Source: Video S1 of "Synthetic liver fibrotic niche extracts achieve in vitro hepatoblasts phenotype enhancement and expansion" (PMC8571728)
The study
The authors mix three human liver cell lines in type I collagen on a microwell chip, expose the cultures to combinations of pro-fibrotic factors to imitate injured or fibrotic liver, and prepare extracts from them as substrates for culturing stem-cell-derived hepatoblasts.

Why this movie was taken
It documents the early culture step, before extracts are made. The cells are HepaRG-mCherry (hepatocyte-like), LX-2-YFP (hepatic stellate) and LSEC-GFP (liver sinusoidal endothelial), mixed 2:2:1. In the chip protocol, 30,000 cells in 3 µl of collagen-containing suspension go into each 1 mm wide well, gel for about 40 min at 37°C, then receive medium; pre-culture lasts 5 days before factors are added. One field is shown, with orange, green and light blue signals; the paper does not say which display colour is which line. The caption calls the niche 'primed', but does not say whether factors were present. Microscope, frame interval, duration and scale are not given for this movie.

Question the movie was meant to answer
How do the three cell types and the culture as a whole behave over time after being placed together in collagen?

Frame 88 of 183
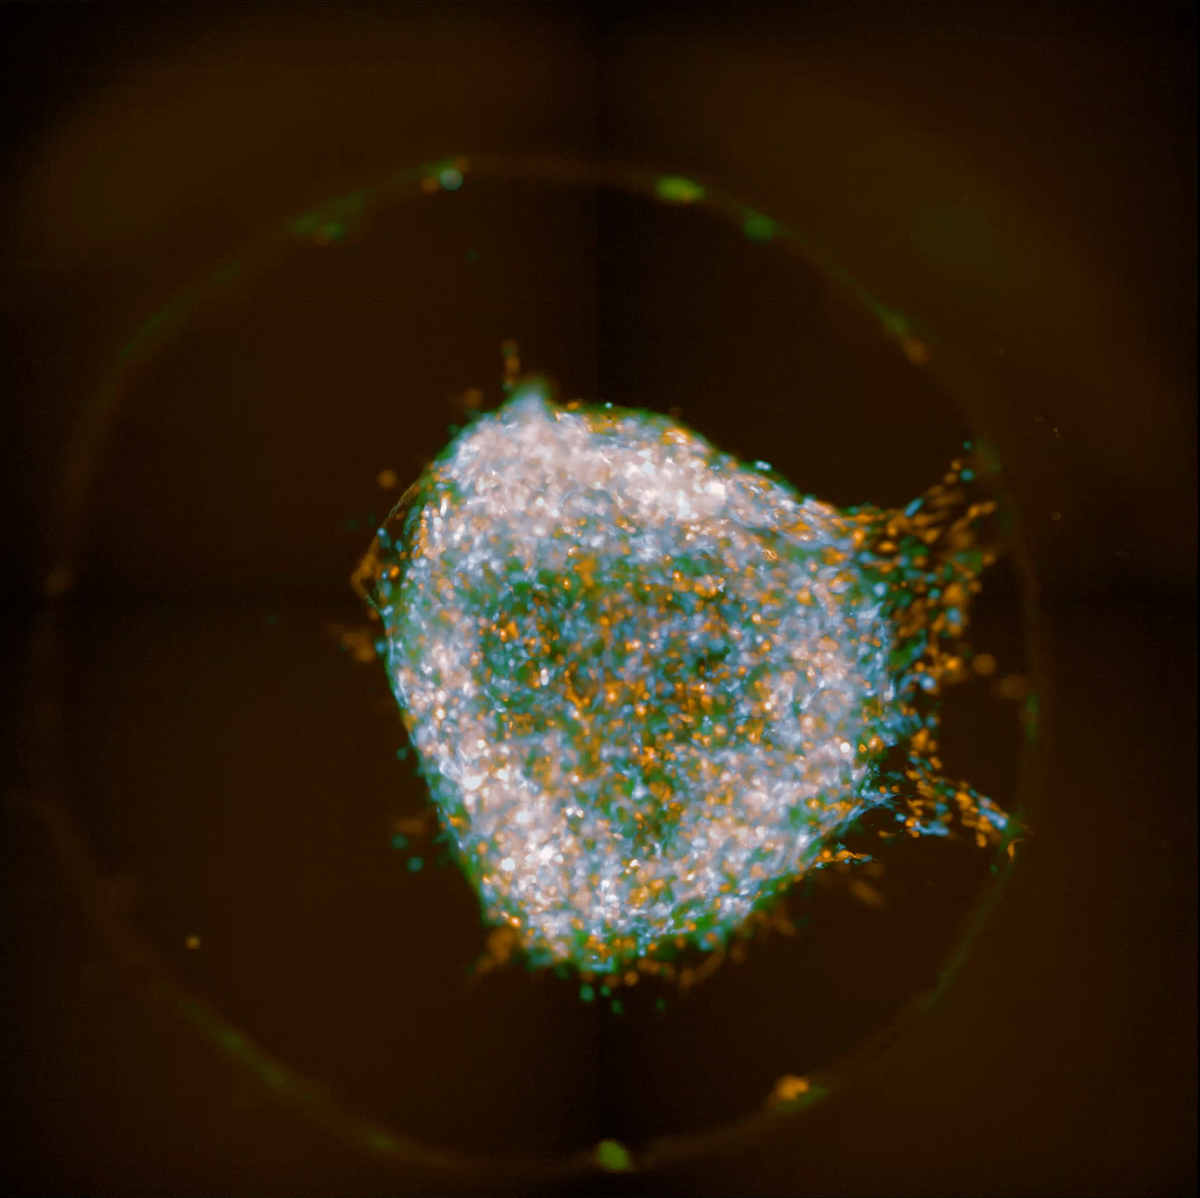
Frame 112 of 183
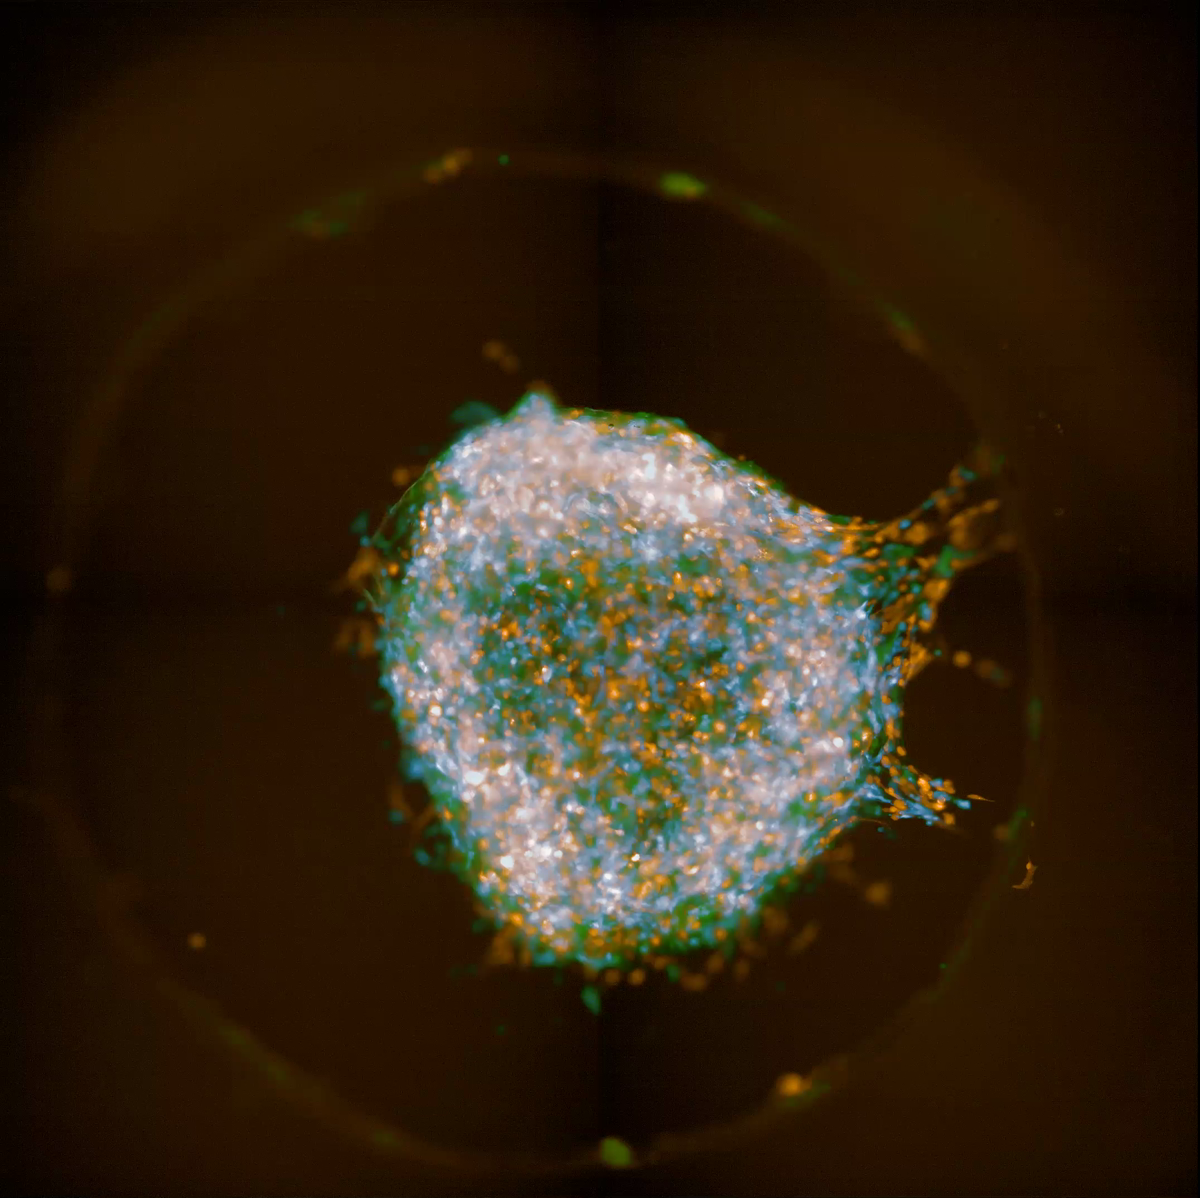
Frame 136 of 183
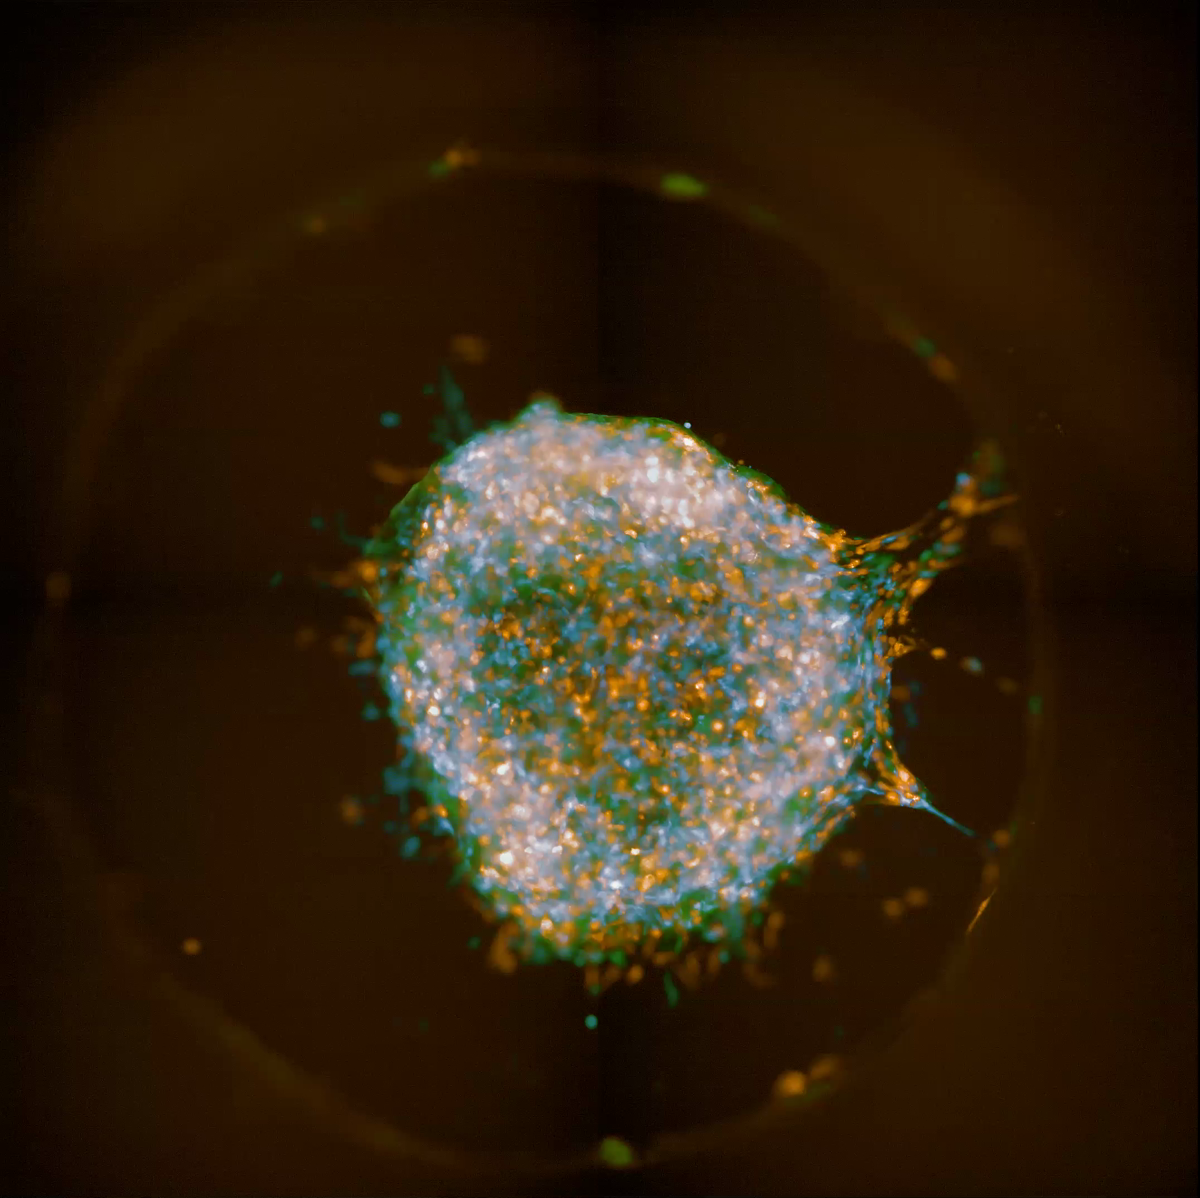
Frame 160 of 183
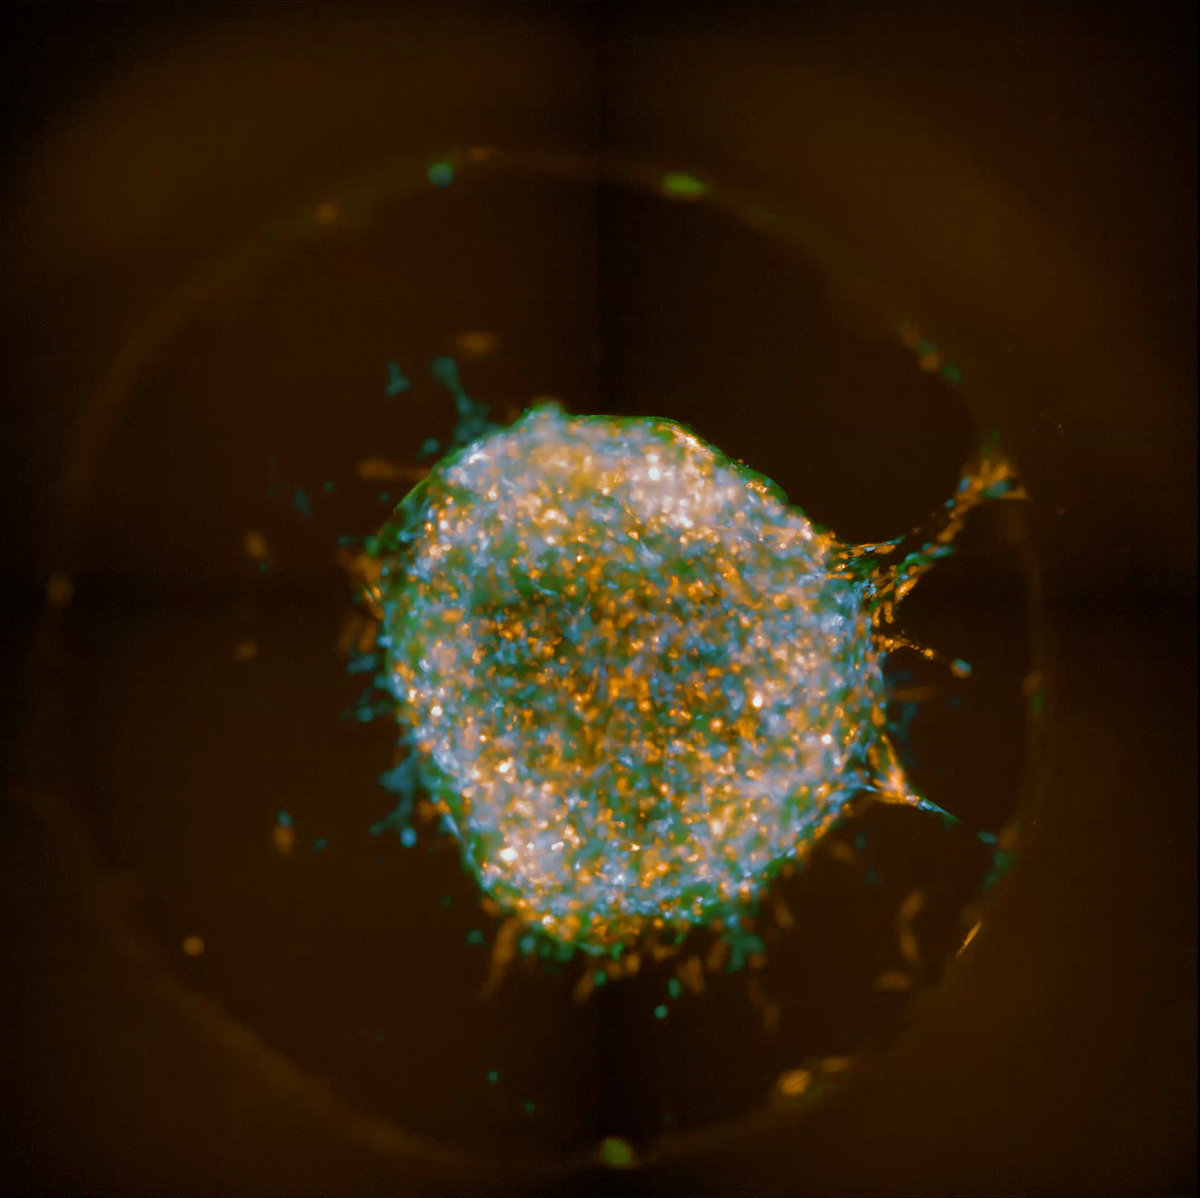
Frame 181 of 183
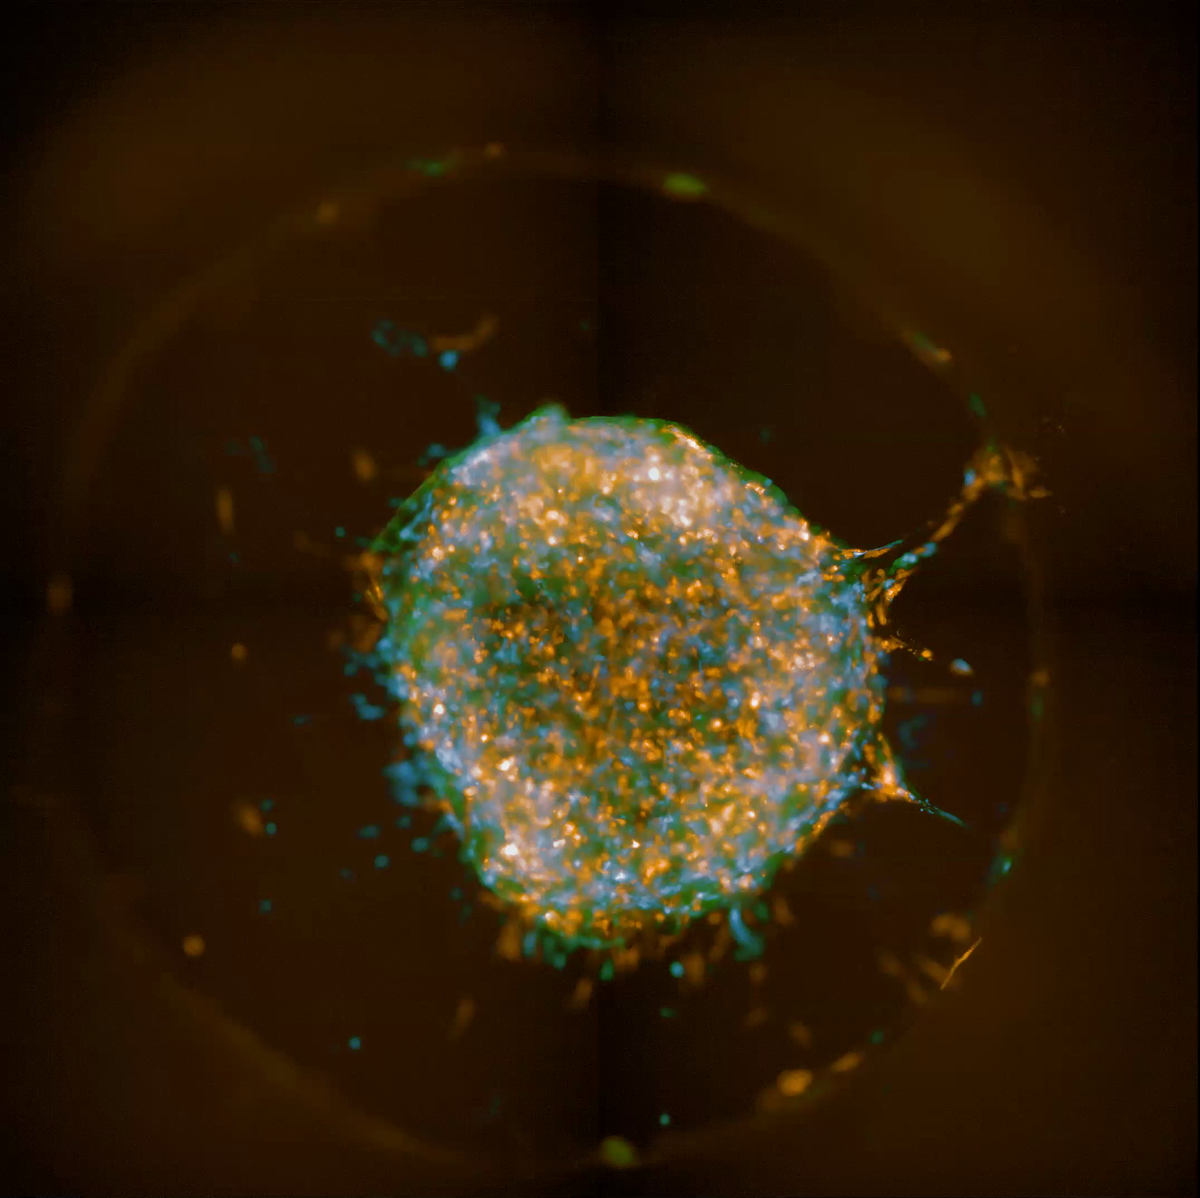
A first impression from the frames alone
One cell line's signal fades selectively in the packed core while its neighbours and its own emigrants stay bright. Seen: after the outline is nearly fixed, the early spindle label loses about half its core signal (values from my earlier notes), the fringe label in the same core persists in recognisable places, and cells carrying the fading label stay bright outside. Whole-field bleaching or display scaling should not spare rim and emigrants. Inference: selective death, reporter loss or quiescence under crowding or low oxygen, or movement to another depth. GFP-type reporters need oxygen to mature, so hypoxia could dim a living line. If lines are lost unequally, extracts made from such niches might come from a different cell mix than was seeded.

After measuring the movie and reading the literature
Stellate-cell label fades across the packed tissue
In one culture of three mixed liver cell lines, the colour marking the stellate (scar-forming) cells lost about 40-50% of its displayed light across most of the compacted mass over roughly the second day, only modestly more in the centre, while the hepatocyte colour mostly held; the movie cannot say whether cells died, the label was quenched, or light bleached it.

Three human liver lines gelled together pull themselves into a compact body. The first reader saw one line's colour fade in the core afterwards while neighbours and emigrants stayed bright.

What cannot be tested comes first. There is one movie of one well, in processed colour, with no death or hypoxia marker, no raw channels and no unimaged control. Cause and generality are open.

The fading colour is LX-2-YFP, the stellate line, by the colour keys of Fig 1D and Fig S1A. The fade is real in the displayed data. From frame 103 to 183, blue fell by more than a fifth in 305 of 334 body blocks, against 25 of 334 in the preceding interval; red did so in 111 of 334, only 12 of 135 of them in the core. Mean blue fell 47% in the core and 39% in the shell. It begins late, as a ramp.

The stated geography is mostly wrong. Rim sparing appears when depth is measured from a shrinking edge; at matched brightness in a fixed mask shallow and deep zones keep similar fractions, 0.62 to 0.56. A modest core excess survives: 88 of 122 followed core blobs dimmed against 101 of 191 in the shell. Cells outside became more numerous and their bright end did not fall, but their median did (62 to 50), and individual emigrants could not be followed.

Measurements against a biological reading: half the blocks also lose raw green, shell red falls 18%, some fixed wall objects lose green, and bright specks that might be debris decline. Blue haze falls more than resolved detail, which first suggested loss from deep layers; simulated uniform dimming under a saturating display, or a raised black level, gives a similar though not identical pattern.

My leading account, at about 40%, is loss or silencing of some stellate cells inside the body: resolved core blue cells fall from 125 to 87, red from 118 to 107. Bleaching or phototoxicity (25%), display or optics (20%) and acid or low-oxygen effects on YFP (15%) remain live. YFP darkening at low pH while RFP persists is documented.

The paper prints the fade without describing it: Fig S1A is white-blue at 30 h and orange at 48 h. Cell counts are not split by line, and Figs 2 and 3 give later gene expression. The nearest opened paper describes fibroblasts leaving the core of collagen microtissues. What remains is a caution about reading reporter colour as a cell count in dense tissue.

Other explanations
1. Photobleaching or phototoxicity of the YFP line (about 25%). For: near-uniform loss; poor photostability of YFP derivatives (PMC4047046 abstract); some fixed wall objects lose green between frames 55 and 183, e.g. G-18 from 49 to 24 and 48 to 28; raw G falls in half the blocks; a saturating display could mimic part of the haze/detail split. Against: blue barely falls in 63-103 (25 of 334 blocks); much of the wall loss is early; outside cells as a population hold their bright end, though they may be fresh arrivals. Delayed phototoxicity is not excluded.

2. Optics, black level, display or unmixing (about 20%). For: shell red haze also falls 91 to 67 and red detail rises; a simulated black-level rise of 50 gives haze/detail 0.29/0.86 (core) and 0.58/0.99 (shell), a similar pattern. Against: such a rise should remove most outside cells, whose median peak is about 50-60, yet they increase; core red is flat and not defocused; a single exposure change would be a step. Only raw data can settle it.

3. YFP quenching or failed maturation in living cells (about 15%). For: YFP goes dark at low pH while RFP does not (PMC3009963); eGFP needs oxygen to form (PMC3439463 abstract). Against: mCherry also needs oxygen (established), the core excess is modest, and resolved cells drop in number. Kept contrast is no longer strong evidence against it.

4. Movement in depth or out of the body: emigration is real but small; depth change alone should not remove 40% of summed light in what looks like widefield imaging (inference from blur discs). Unlikely as main cause.

5. Hoechst as the blue: unlikely. Blue-only pixels carry G/B about 0.8, and Methods stain with Hoechst only after induction, although Fig S1A's heading lists it.

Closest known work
Nearest opened: PMC5001707. Fibroblasts in contracted collagen microtissues end in a surface shell around a sparsely populated core, mostly by 48-72 h, depending on fibronectin. Same: contractile mesenchymal cells, collagen microtissue, similar time. Differs: one cell type, depth profiles of nuclei, redistribution rather than dimming of one of three lines. What is left as new is only the selective fade of one reporter line in a three-line liver body, seen in one well, cause unknown.

PMC3009963 (opened): reversible YFP extinction at low cytosolic pH in plant cell death while RFP persists. Same: YFP-selective extinction. Differs: plant cells, not tissue compaction.

PMC8459590 (opened): HepaRG with LX-2 or activated stellate cells in collagen I; contraction appears complete within 48 h. Same: cells and gel. Differs: no fading line in the passages read.

PMC10647544 (opened): Huh-7/LSEC/macrophage/LX-2 organoids. No per-line live tracking in the passages read.

PMC3439463 (abstract only): eGFP reporter limited to aerobic conditions. PMC4047046 (abstract only): YFP derivatives' poor photostability and pH/chloride sensitivity.

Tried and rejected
Depth profile from each frame's own edge: strong apparent core gradient, mostly gone in a fixed mask at matched brightness. Haze loss as proof that deeper layers fade: weakened by simulations of saturating display and black-level rise. Fixed-coefficient unmixing of green: negative residuals, replaced by regression. Rise in bright specks as death debris: none. Following outside cells individually: 8 starts, unreliable. Wall objects as bleaching references: inconsistent, several gain red and body glare changes. Tile artefact: all four quadrants fall. Defocus: red sharpness stable.

